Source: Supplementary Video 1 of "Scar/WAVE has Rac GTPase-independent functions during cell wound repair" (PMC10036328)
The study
The authors use a laser to wound the cortex of living syncytial Drosophila embryos (nuclear cycle 4-6) and film the repair. They test the parts played by the Rac GTPases and by SCAR, a branched-actin nucleation factor usually regarded as acting downstream of Rac.

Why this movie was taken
To compare actin during repair in three conditions, side by side: A, control (buffer injected); B, injected with the Rac inhibitor NSC 23766; C, SCAR RNAi knockdown. All embryos express the actin reporter sGMCA (GFP), shown in grey; brighter means more reporter signal. The images are confocal xy views, anterior up. Below each is a radially averaged intensity profile across the wound area (arbitrary units, grey band 95% confidence interval; x axis apparently pixels from the wound centre; y scales differ between panels and over time). The laser target was 18 × 18 µm. The movie starts unwounded (UW), then prints seconds after wounding, to 1680 s. Stated imaging: every 30 s for 15 min, then every 60 s. No scale bar is visible in the frames seen.

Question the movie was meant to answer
How do actin distribution and wound size change over time after wounding, and do they differ among the three conditions?

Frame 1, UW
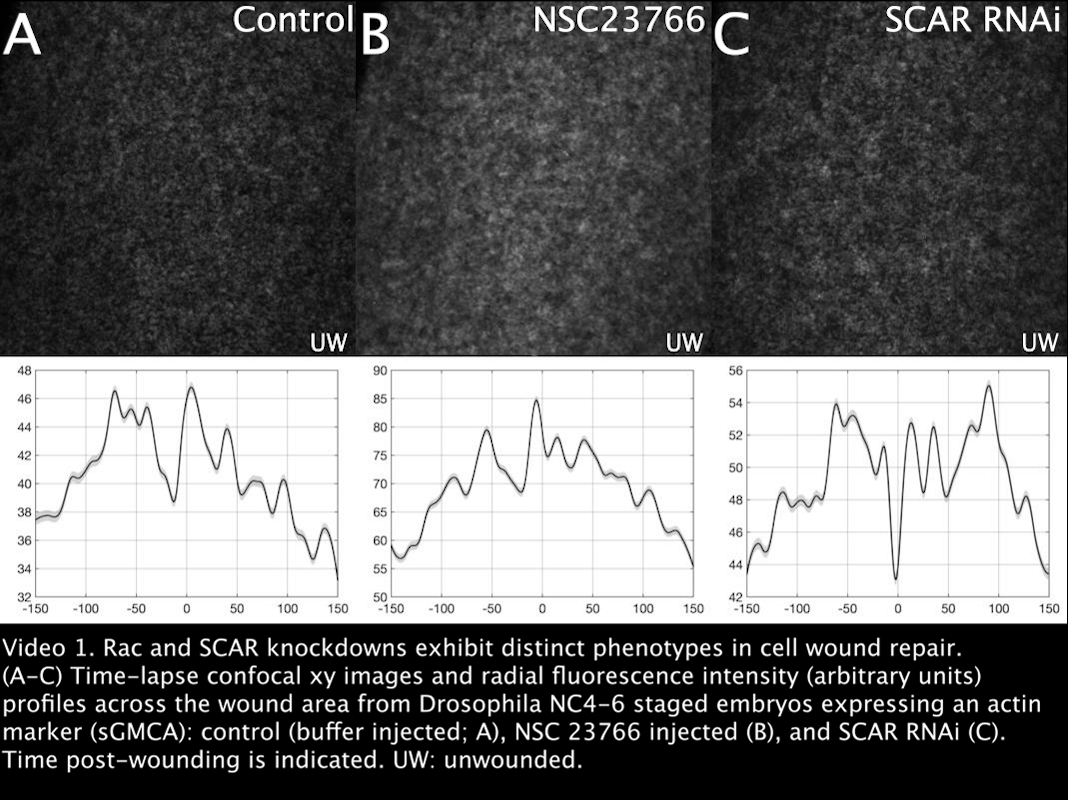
The early Drosophila embryo is one giant cell: at nuclear cycles 4-6 its nuclei divide without cytokinesis and still lie deep in the yolky cytoplasm, so the surface is a continuous plasma membrane backed by a thin actin cortex. sGMCA, the actin-binding part of moesin fused to GFP, reports filamentous actin there. From other work, a laser wound lets in calcium, vesicles plug the hole, and Rho-family GTPases organise an actomyosin ring at the wound edge, with a halo of actin around it, that draws the membrane and cortex closed before the cortex is remodelled. Rac is thought to drive branched actin by activating SCAR, which in turn activates Arp2/3. If SCAR carried most of Rac's role, inhibiting either should disturb repair similarly.

At present all three cortices are intact and resting. Actin forms a fine, mottled meshwork with no hole, ring or halo, and the profiles show only small irregular peaks, with a gentle fall toward the edges that probably reflects the embryo's curvature. Neither treatment has visibly stripped the cortex of actin. The NSC 23766 embryo starts brighter (about 55-85 units, against 33-47 in control and 43-55 in SCAR RNAi), but reporter level or focus could explain that, so each embryo is best judged against its own baseline.

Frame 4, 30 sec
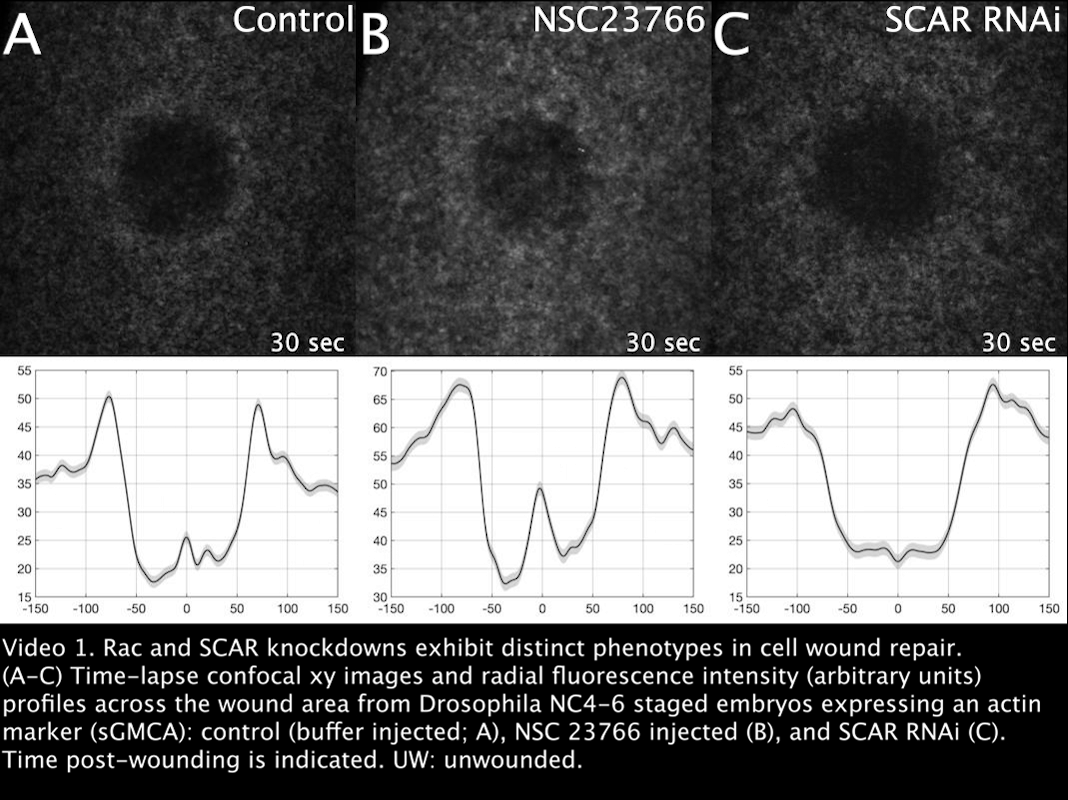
The laser has breached the cortex and the hole is widening, probably because resting cortical tension is no longer balanced there. In control, a small, roughly square actin-poor patch at 0 s becomes a larger, rounded hole by 30 s, its half-width rising from about 40 to 60 units. The actin texture just outside all three wounds shifts outward, as recoil should. That shift is only a few units, however, much less than the hole's growth, so compression or actin loss close to the edge probably adds to it. All three wounds expand, so neither treatment visibly abolishes recoil. SCAR RNAi has the widest hole (about 70), though one embryo cannot establish a difference.

Repair is already starting in control: actin at the rim reaches about 50 units against 35-40 farther out, above its unwounded level, and the cortex beyond the rim has begun creeping inward. In NSC 23766 and SCAR RNAi the nearby cortex is still moving outward. The rim is broader and weaker relative to surrounding cortex in NSC 23766 (about 68 against 54-60) and barely raised in SCAR RNAi. This hints at a slower response in both. The NSC wound also keeps more mottled signal inside, perhaps residual cortex.

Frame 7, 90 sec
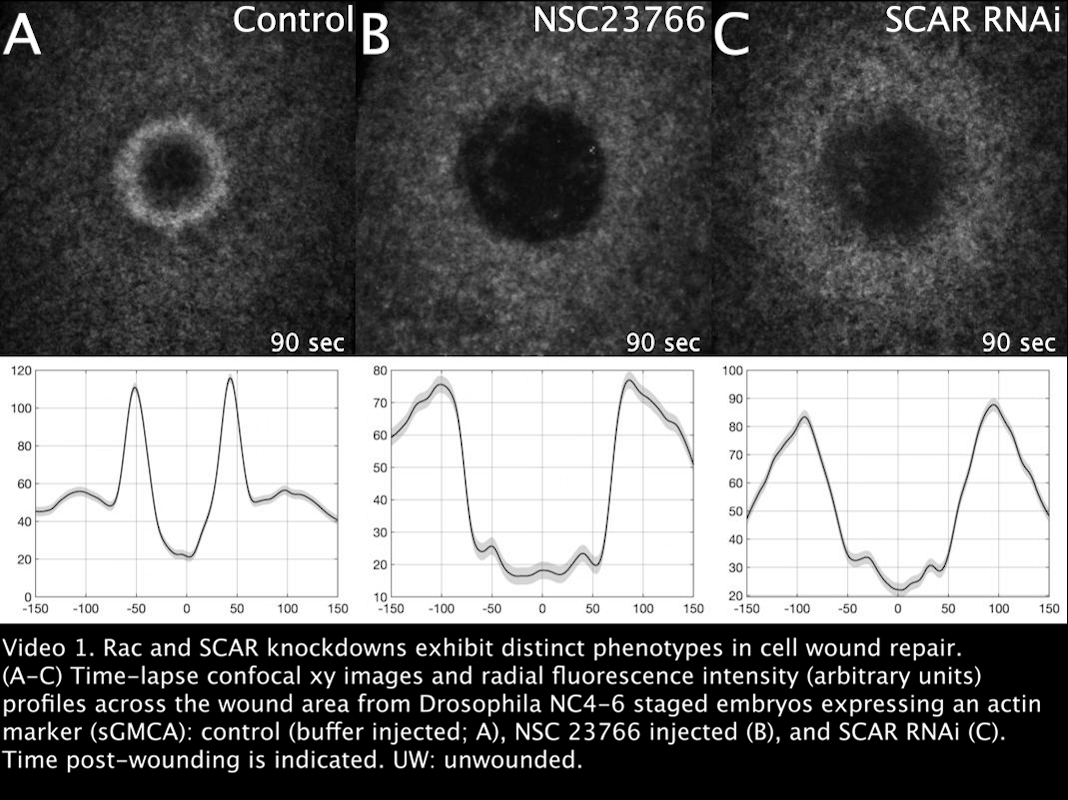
The control cortex has moved from opening to closure by streaming toward the wound, while the two treated wounds part ways. Its actin texture now flows inward from every side at about 13-18 units per 30 s. Actin condenses at the edge into a narrow ring that more than doubles (about 50 to 113 units) as its radius falls from roughly 75 to 47, and the surrounding cortex brightens into a shallow halo (about 39 to 54). The flow outruns the closing edge, so cortex must be compacting into the ring and halo, probably along with new assembly; myosin, the likely motor, is not labelled.

The NSC 23766 wound is still opening, its half-width growing from about 60 to 75, mostly by 60 s. Inward flow has barely begun, at about 1-2 units per 30 s. The edge is sharp, but actin there (about 76) stays within its own baseline range, without a discrete ring. The interior signal fades to below 20, consistent with loss of the suspected residual cortex.

The SCAR RNAi cortex does recruit actin, reaching about 88, well above baseline, but in a broad, diffuse halo. Its hole widens until 60 s, then begins to shrink as inward flow rises to about 7 units per 30 s. Focusing of actin at the edge is poor, so at this stage losing SCAR does not simply mimic Rac inhibition.

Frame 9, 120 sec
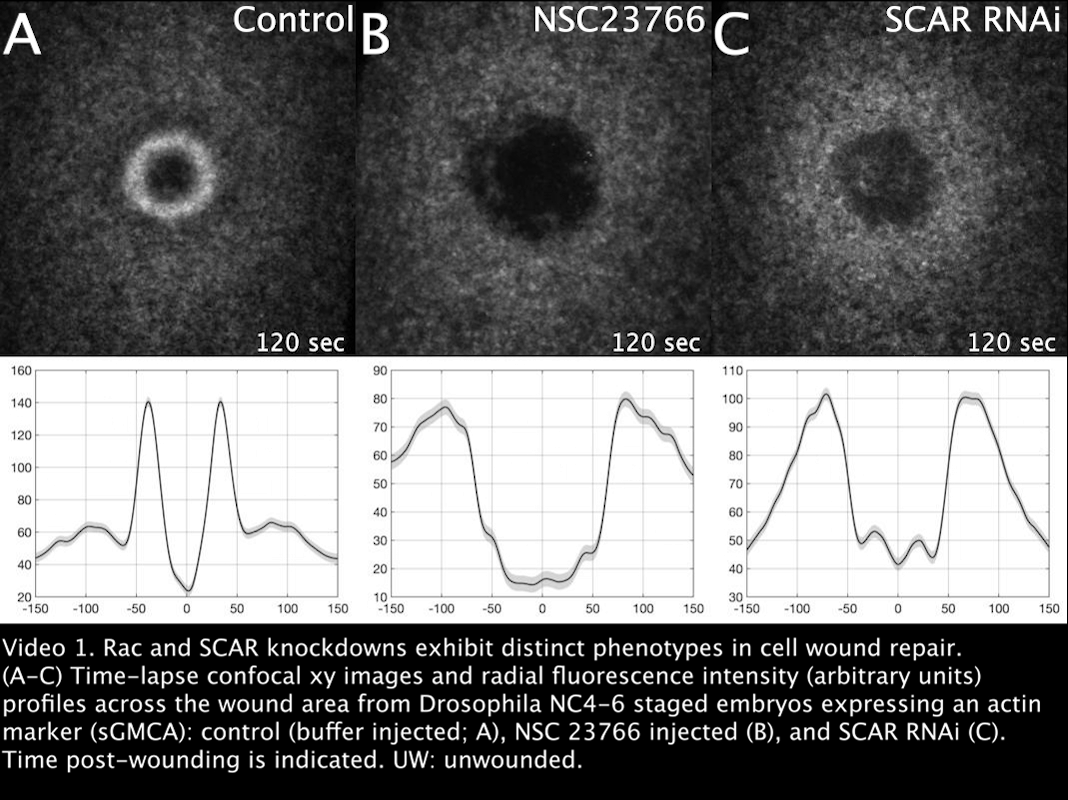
Closure is now under way in all three cortices, but organised differently in each. In control, the ring keeps contracting: its radius falls from about 47 to 36 units as peak actin rises from 113 to 141, with little change in width. Shortening the circumference could account for most of that gain. Yet the surrounding cortex still streams inward at about 15 units per 30 s, faster than the ring itself moves, so delivered actin must be packing into the halo (now about 59) or being offset by filament loss.

The SCAR RNAi cortex closes at least as fast over this interval, its half-width falling from about 65 to 50, still without a narrow ring. Its inward flow has reached about 12 units per 30 s, and the broad halo moves inward and strengthens to about 100, so weak focusing does not prevent early closure. Actin signal inside roughly doubles (22-34 to 42-53), perhaps by assembly within the wound, or because the plugged surface rises into focus.

The NSC 23766 wound has stopped opening and begins to shrink (about 75 to 66), unevenly, with a ragged, speckled margin on one side, as inward flow finally develops at about 5 units per 30 s. Rim actin barely rises (76 to 80), and the centre stays empty.

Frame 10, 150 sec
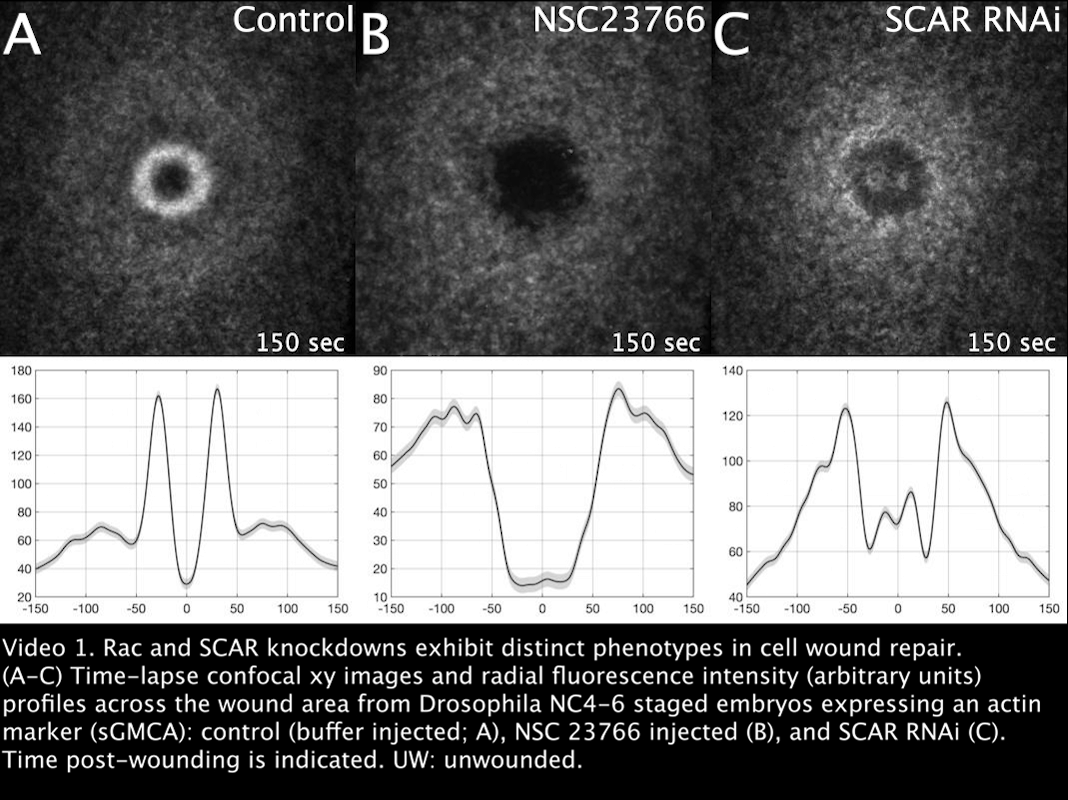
All three cortices keep closing, but the SCAR RNAi cortex is now focusing actin at its edge. There, rim actin rises from about 100 to 125 units as its peak moves inward from about 72 to 50, while actin farther out, near 75, stays around 98. Edge focusing is therefore delayed and weak rather than absent. Clumped actin also builds up inside this wound (centre about 42 to 72), separated from the rim by a dimmer zone near 58. That separation favours local assembly or accumulation over a uniform rise into focus, though a domed plug could still contribute.

The NSC 23766 wound narrows quickly (half-width about 66 to 50) and its ragged side fills in, yet rim actin barely rises (about 80 to 84) and the centre stays empty. The surrounding cortex now moves inward as a sheet at about 6-7 units per 30 s, enough to bring in much of the edge. A strong actin ring is therefore not needed for this phase, although what drives the flow is not labelled. In other work on this wound model, losing Rac severely disrupts directed actin flow (PMC9497110); here it is late and weak rather than absent.

In control, the ring shrinks from about 36 to 29 as its peak rises to 165, still broadly consistent with concentration by shortening, while inflow begins to slow.

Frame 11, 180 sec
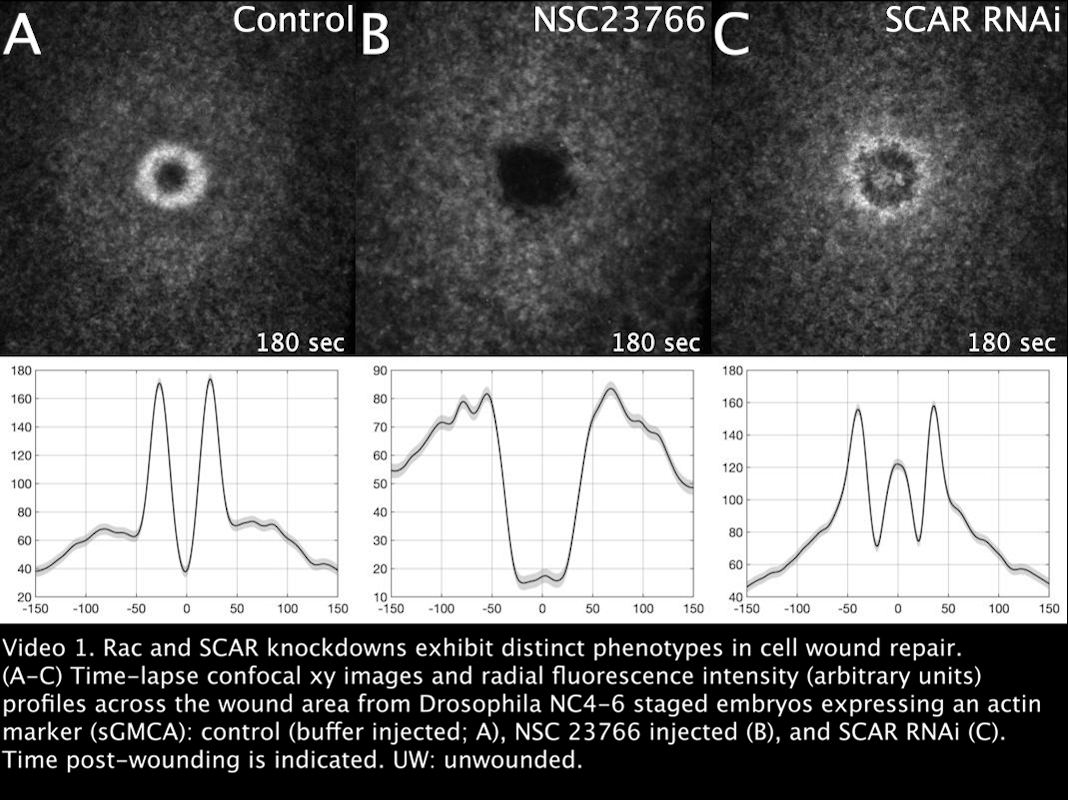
The SCAR RNAi cortex is now gathering actin into a distinct, though still rough, ring. Rim actin rises from about 125 to 157 units as its radius falls from 49 to 38, while actin near 75 units out drops from about 98 to 80. Shortening, and the halo still being carried inward at about 6-10 units per 30 s, could account for this gain. They do not easily explain the central clumps, which rise from about 72 to 122 across a zone that stays dim. That strengthens the case for actin assembling or accumulating inside the wound without normal SCAR levels, perhaps through formins or other Arp2/3 activators.

The NSC 23766 wound also keeps narrowing (half-width about 50 to 40) on a steady inward flow of about 7-8 units per 30 s, but its rim stays near 82-84 and its centre near 15. The two treatments therefore diverge further.

The control ring contracts more slowly (29 to 25) as inflow halves to about 7 units per 30 s. Its peak reaches about 172, less than shortening alone would predict (roughly 190) even though cortex is still arriving, so some actin is probably leaving as it closes.

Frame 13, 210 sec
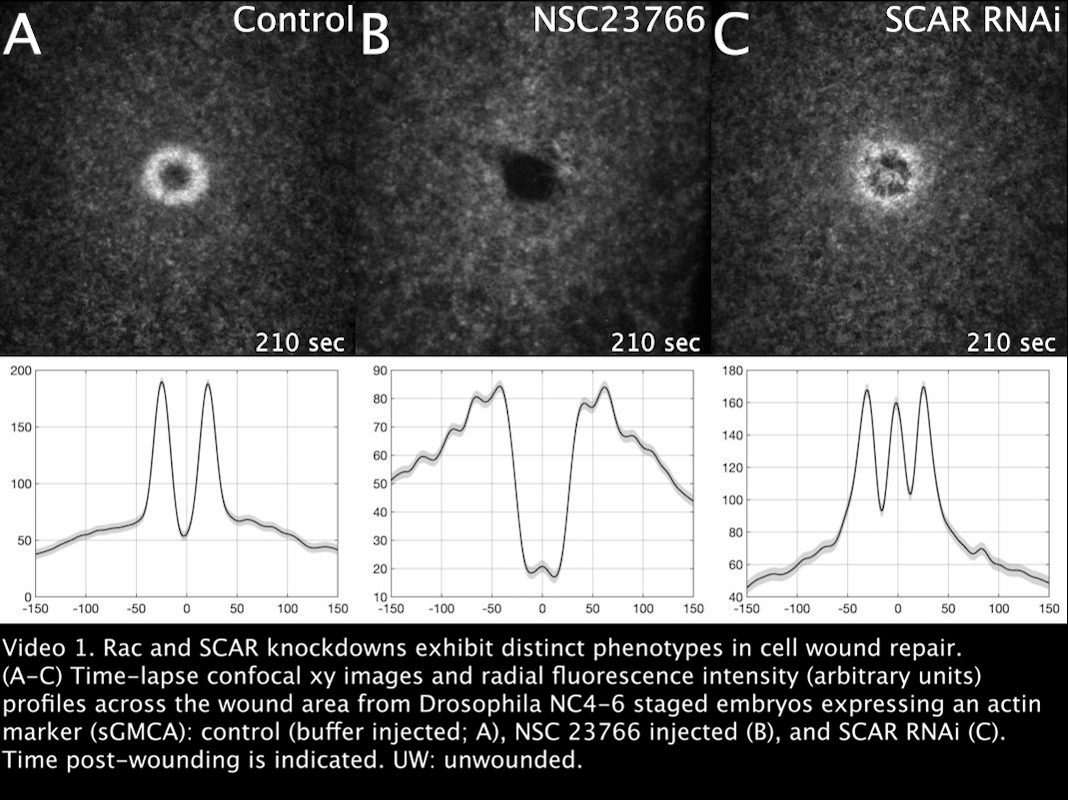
The SCAR RNAi cortex is now bridging its wound with actin as well as drawing the edge in. Its central actin brightens from about 122 to 160 units, nearly matching the rim, and clumps and strands extend across the former dim zone to meet part of the edge. Compaction as the space shrinks may contribute, alongside local assembly. The ring radius falls from about 38 to 28 while its peak rises only from 157 to 169, well short of the roughly 210 expected if all ring actin were retained, so some filaments probably disassemble or leave the ring. Inward flow of the surrounding cortex is almost over, leaving little fresh cortex to supply it.

The NSC 23766 wound closes about as quickly (half-width about 40 to 27), still without a ring and with a nearly empty centre. Its cortex now moves in faster than either other cortex, at about 8 units per 30 s, a late peak to a flow that control has nearly finished. Wispy actin appears along one margin, so the edge advances unevenly.

The control ring creeps inward (25 to 23) and its peak reaches about 190, close to the shortening prediction, as its inflow fades to about 3 units per 30 s. The surrounding halo has begun to dim (about 58 to 53).

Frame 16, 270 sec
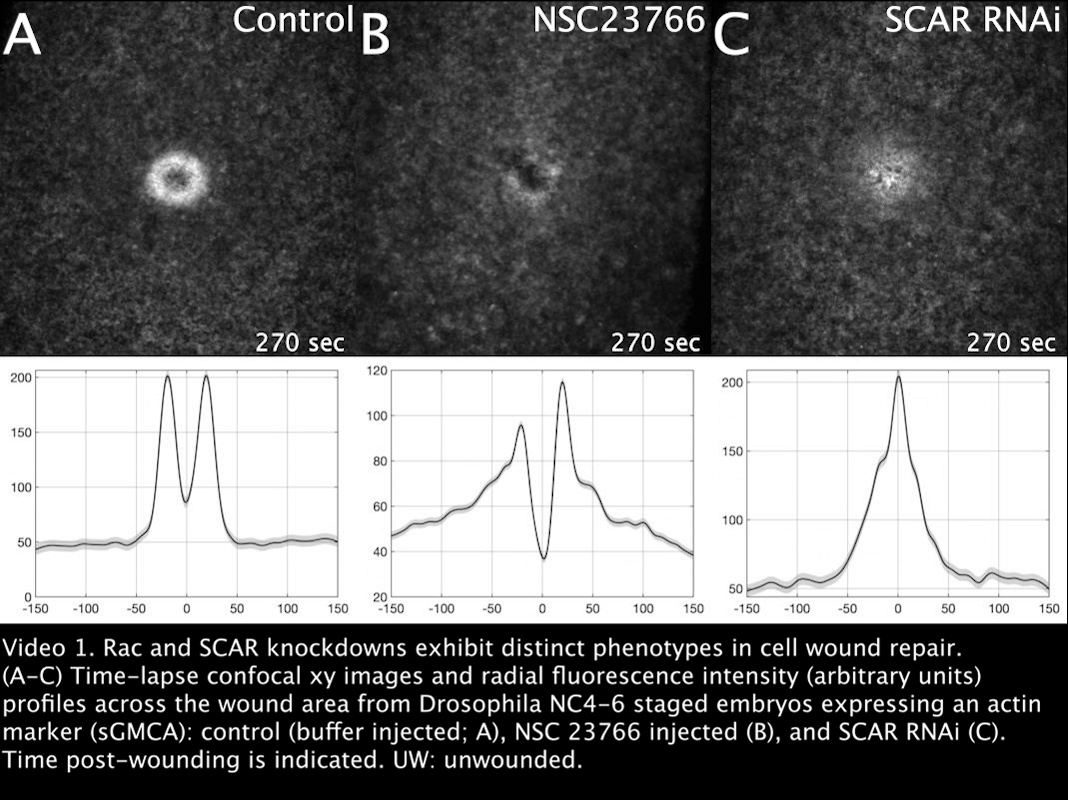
The SCAR RNAi cortex has replaced its ring with a continuous, actin-rich patch. Its centre climbs from about 160 to 205 units while rim actin falls from 169 to a shoulder near 142, leaving only small dark pits. The converging edge has probably merged with actin built inside, with some ring filaments disassembling. Actin coverage does not prove that the membrane has sealed.

The NSC 23766 cortex nearly closes its hole (half-width about 27 to 11) and, mostly after 240 s, gathers actin at the edge above baseline, in uneven clumps (about 96 and 115). Its inward flow falls from about 6 to 2 units per 30 s meanwhile, so rim recruitment comes as flow fades rather than with its peak. Recruitment is therefore late and patchy rather than absent, through incomplete Rac inhibition, another pathway, or compaction of converging cortex.

The control ring creeps inward (23 to 19) without further inflow and reaches about 202, below the roughly 230 predicted by shortening, so some actin loss is again possible; its halo sinks further, to about 48. Its centre rises from 55 to 87, through infilling or overlap of the ring's blurred inner edges. The SCAR RNAi wound has now overtaken control in covering its centre, whereas the NSC centre is still darker (about 37).

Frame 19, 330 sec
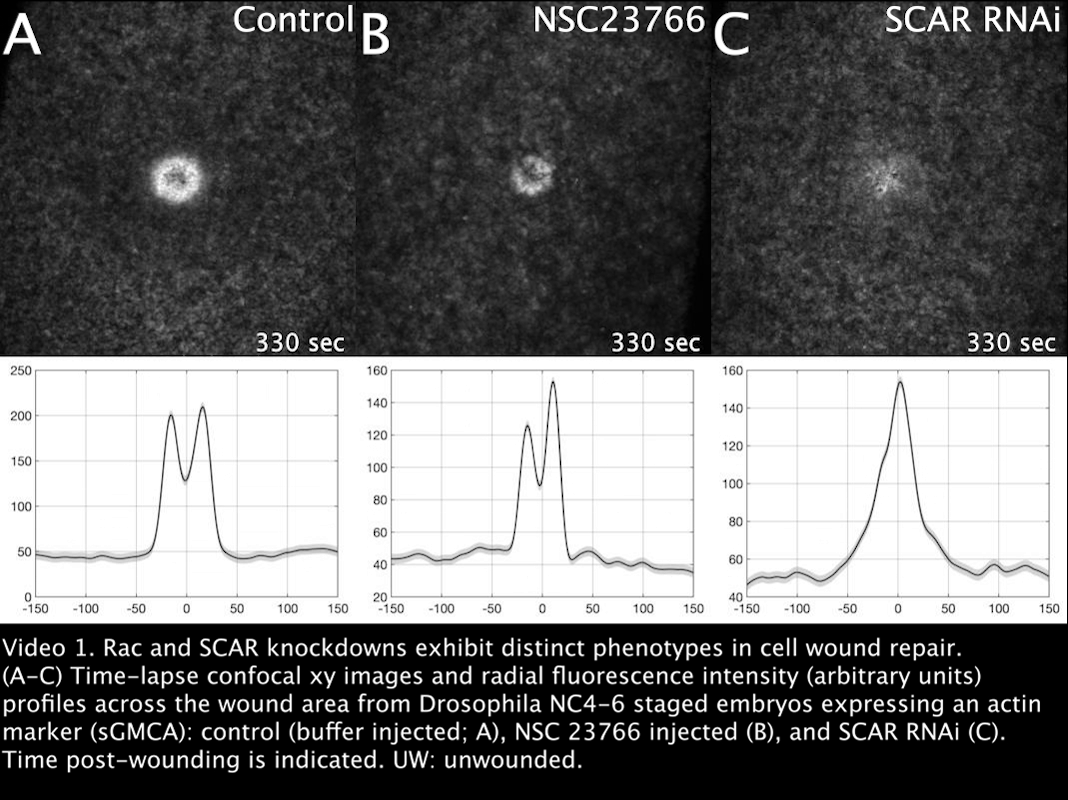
The SCAR RNAi cortex has passed its actin peak and begun dismantling its patch. Central actin falls from about 205 to 154 units, mostly after 300 s, without the patch spreading or the distant cortex brightening. Net filament disassembly fits better than outward flow, though local sinking could contribute. Small dark pits remain in a clumpy patch.

The NSC 23766 cortex now assembles a recognisable but broken ring. Its mean radius falls from about 20 to 13 as its peaks rise from 96 and 115 to 126 and 153; the surrounding halo drops from roughly 70 to 50. Inward flow has stopped by 300 s and then turns outward at about 3 units per 30 s, so the lost halo is not simply being swept into the ring. Shortening could explain most of the rim's gain, with local assembly possible. Ring formation under the inhibitor thus looks strongly delayed, not blocked. The centre (about 89) is still dimmer than control's.

The control ring barely contracts (19 to 16) and stays near 200-210, while its centre fills from 87 to 128. Because the ring is shrinking at constant brightness, its total actin is falling, by roughly 14% with the filled centre included. Net disassembly therefore already outpaces assembly.

